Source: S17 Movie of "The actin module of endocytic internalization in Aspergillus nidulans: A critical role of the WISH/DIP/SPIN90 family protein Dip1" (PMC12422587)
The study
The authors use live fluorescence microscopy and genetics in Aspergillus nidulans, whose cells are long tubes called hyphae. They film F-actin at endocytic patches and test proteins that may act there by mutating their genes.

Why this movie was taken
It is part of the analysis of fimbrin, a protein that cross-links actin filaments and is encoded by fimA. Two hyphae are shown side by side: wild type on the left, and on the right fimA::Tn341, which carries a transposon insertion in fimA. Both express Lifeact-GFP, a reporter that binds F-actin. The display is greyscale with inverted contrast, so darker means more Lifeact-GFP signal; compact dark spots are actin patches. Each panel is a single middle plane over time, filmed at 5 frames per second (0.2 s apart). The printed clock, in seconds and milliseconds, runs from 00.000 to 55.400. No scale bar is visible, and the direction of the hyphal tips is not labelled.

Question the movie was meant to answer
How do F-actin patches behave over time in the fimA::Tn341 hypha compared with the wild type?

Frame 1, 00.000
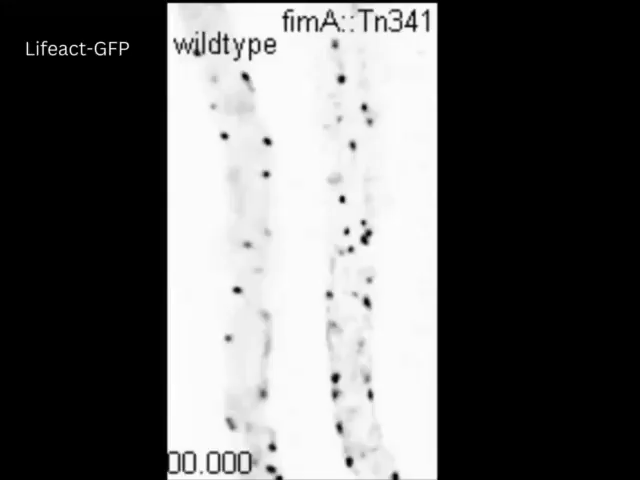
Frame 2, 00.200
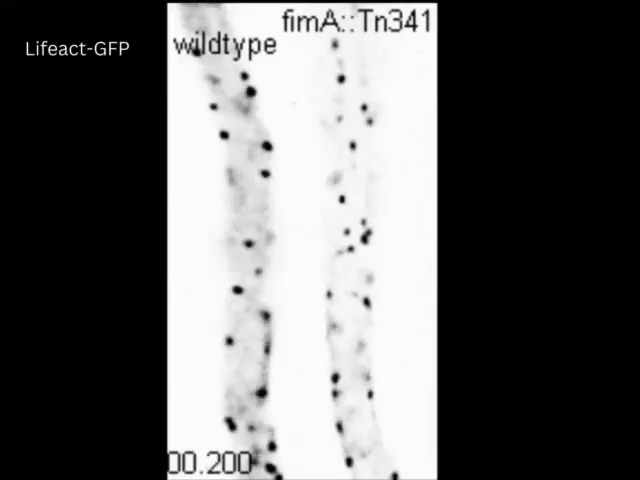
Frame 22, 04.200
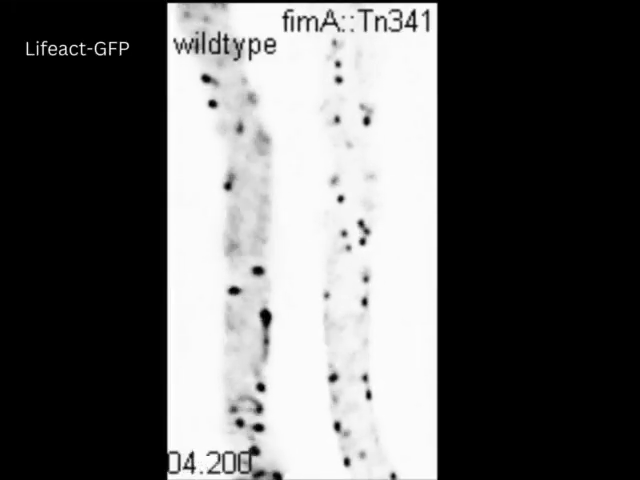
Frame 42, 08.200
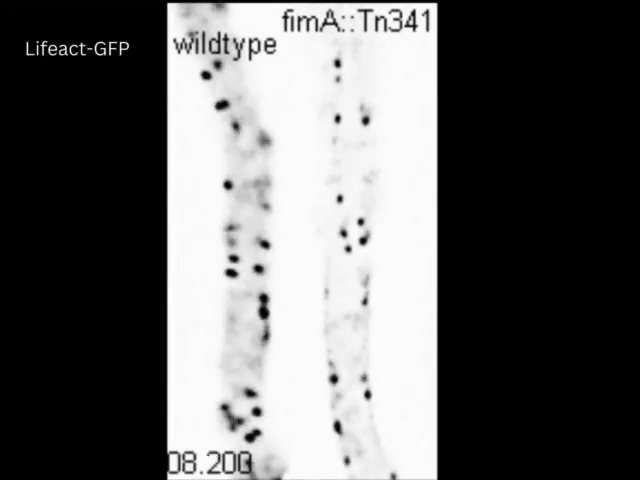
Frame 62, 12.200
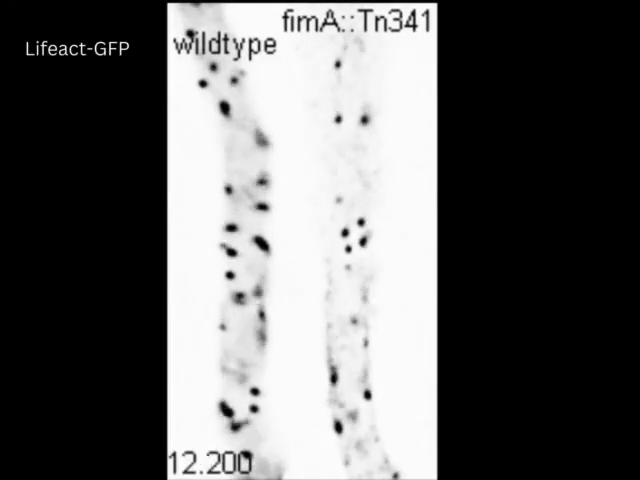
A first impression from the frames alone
Actin patches may be shaped differently: drawn out across the cortex in wild type, flattened along it in fimA::Tn341. Seen in the frames: many strong wild-type patches are ovals with their long axis pointing into the hypha (frames 8, 22, 125-127 and, very clearly, 214-231). Many strong mutant patches are narrow and lie along the wall (frames 32, 80, 125-140). The notes treat the phenotype as motility and lifetime only. Known from other fungi: fimbrin cross-links stiffen the network that pushes the membrane inward. Inference: cross-linked networks may grow radially, whereas uncross-linked ones spread along the membrane, which would be a static shape readout of failed force coupling. The exceptions are wild-type tailed patches that lie along the cortex. Different resizing of the two panels could also produce this.

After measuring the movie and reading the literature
Fimbrin-mutant actin patches lie flattened along the wall
In the one filmed hypha of a fungus with damaged fimbrin, 40 of 41 longer-lived actin spots at the cell edge were longer along the wall than into the cell, against 5 of 44 in the one normal hypha beside it; part of the difference may be a stretched image panel, and the cause is untested.

The tests that would settle this could not be run: unscaled files or beads, more mutant hyphae, and a complemented strain. What follows is one hypha per genotype.

Fimbrin cross-links the branched actin that pushes endocytic membrane inward. The source paper reports that fimA::Tn341 patches last twice as long and do not move. The first reader proposed that they also differ in shape: inward-pointing in wild type, flattened along the wall in the mutant.

The mutant half is there. Mutant wall patches are 0.73 times as wide inward as along the wall (50 patches), against 1.04 in wild type (80 patches). Of longer-lived wall patches, 40 of 41 mutant and 5 of 44 wild-type are clearly flattened. Planted round spots measure as round, and blurring the mutant towards wild-type sharpness leaves 0.78-0.80. The wild-type half is weak here, because interior patches show the same slight bias. It is better supported by one other wild-type hypha, S5, where wall patches are 1.10 and the seven interior ones round.

Part of the mutant effect is probably not biological. Its interior patches also lean vertical (0.86-0.90), as do specks beside it (0.88, though 0.96 between the panels). That suggests a stretch or blur of roughly 10-14%. A uniform stretch cannot explain why wall patches are flatter than interior ones, graded by depth. About a fifth of the width difference therefore remains as wall-related, by inference from ratios.

What makes the spots flat is open. Flat discs seen edge-on at the wall predict the gradient. So would several patches lying unresolved in a row; larger spots are flatter, and the test for independent blinking was inconclusive. Spots did not widen during their visible life, which goes against gradual spreading.

Other strains are mixed. A fimA null germling leans the same way but is poorly resolved and not shown to be wall-specific. A slaB-deficient germling with intact fimbrin is not flattened, but a capA abpA double mutant, also fimbrin-intact, is slightly (0.91). In Fig 7H a mutant patch appears to lie along its wall; Fig 7F shows several round or inward-pointing ones.

The source parts read do not mention shape. Yeast work links crosslinker loss to softer networks and longer-lived patches and cites inward-elongated normal networks; no orientation measure in a fimbrin mutant was found. The shape difference is seen; that fimbrin loss causes it, or that it reports failed force, is not tested.

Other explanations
1. Unequal scaling, or blur along a fixed image axis. For: mutant interior 0.86-0.90 and nearby specks 0.88. Against it being everything: cortex-interior difference; isotropic background spectra (insensitive). Contributes to part: about 65%. Whole effect: about 15-20%.
2. Two or more unresolved long-lived patches packed along the wall; at the wall crowding is one-dimensional in the image, so this also gives the depth gradient. For: larger spots are flatter (0.63 against 0.80 for the smallest third); brightness at the two ends correlates only modestly (median 0.39). Against: 95th percentile of n/t is 0.85, so nearly all are affected; no dependence on distance to the next resolved spot. Only 4 patches passed the single-patch filter (0.70 [0.58-0.77]), too few. Not excluded; about 20% as main cause.
3. Mutant spots are sharper and wild-type blur hides the same flattening. Blur-matching and the sharp S5 wild type argue against it; <5%.
4. Wild-type inward elongation reflects motion or several motile structures rather than network shape. Not separable here; plausible for the 4-10% effect.

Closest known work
Nearest opened: PMC6834286 (passages): yeast sac6 null patches live about 33% longer and crosslinker loss softens reconstituted patches and lowers endocytic efficiency; same mechanical idea, no orientation measure in the passages read. PMC12422587 (source, opened): same movie, static long-lived mutant patches, no shape. PMC5993335 (passages): model of cross-linked endocytic actin; cites EM with a yeast actin zone about 200 nm deep and 100 nm wide, which fits inward elongation in wild type; says fimbrin deletion impairs internalization; no mutant shape in the passages read. Left as new: only the orientation of patches relative to the wall in a fimbrin mutant, in one hypha. PMC4386032, PMC4945154 and PMC6557641 were seen only as search results.

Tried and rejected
Estimator bias at the wall: rejected by planted spots (0.99). Wild-type blur or saturation hiding the effect: rejected by blur-matching and non-saturated detections. A short stretch, one wall or one time window: rejected. Long axes turning with wall slope: inconclusive. Spectral bandwidth as a pixel-aspect test: insensitive. Half-to-half brightness correlation as a cluster test: inconclusive, 4 patches passed. Progressive widening along the wall: not seen (1.91, 1.96, 1.85 px by thirds), which goes against spreading over time.

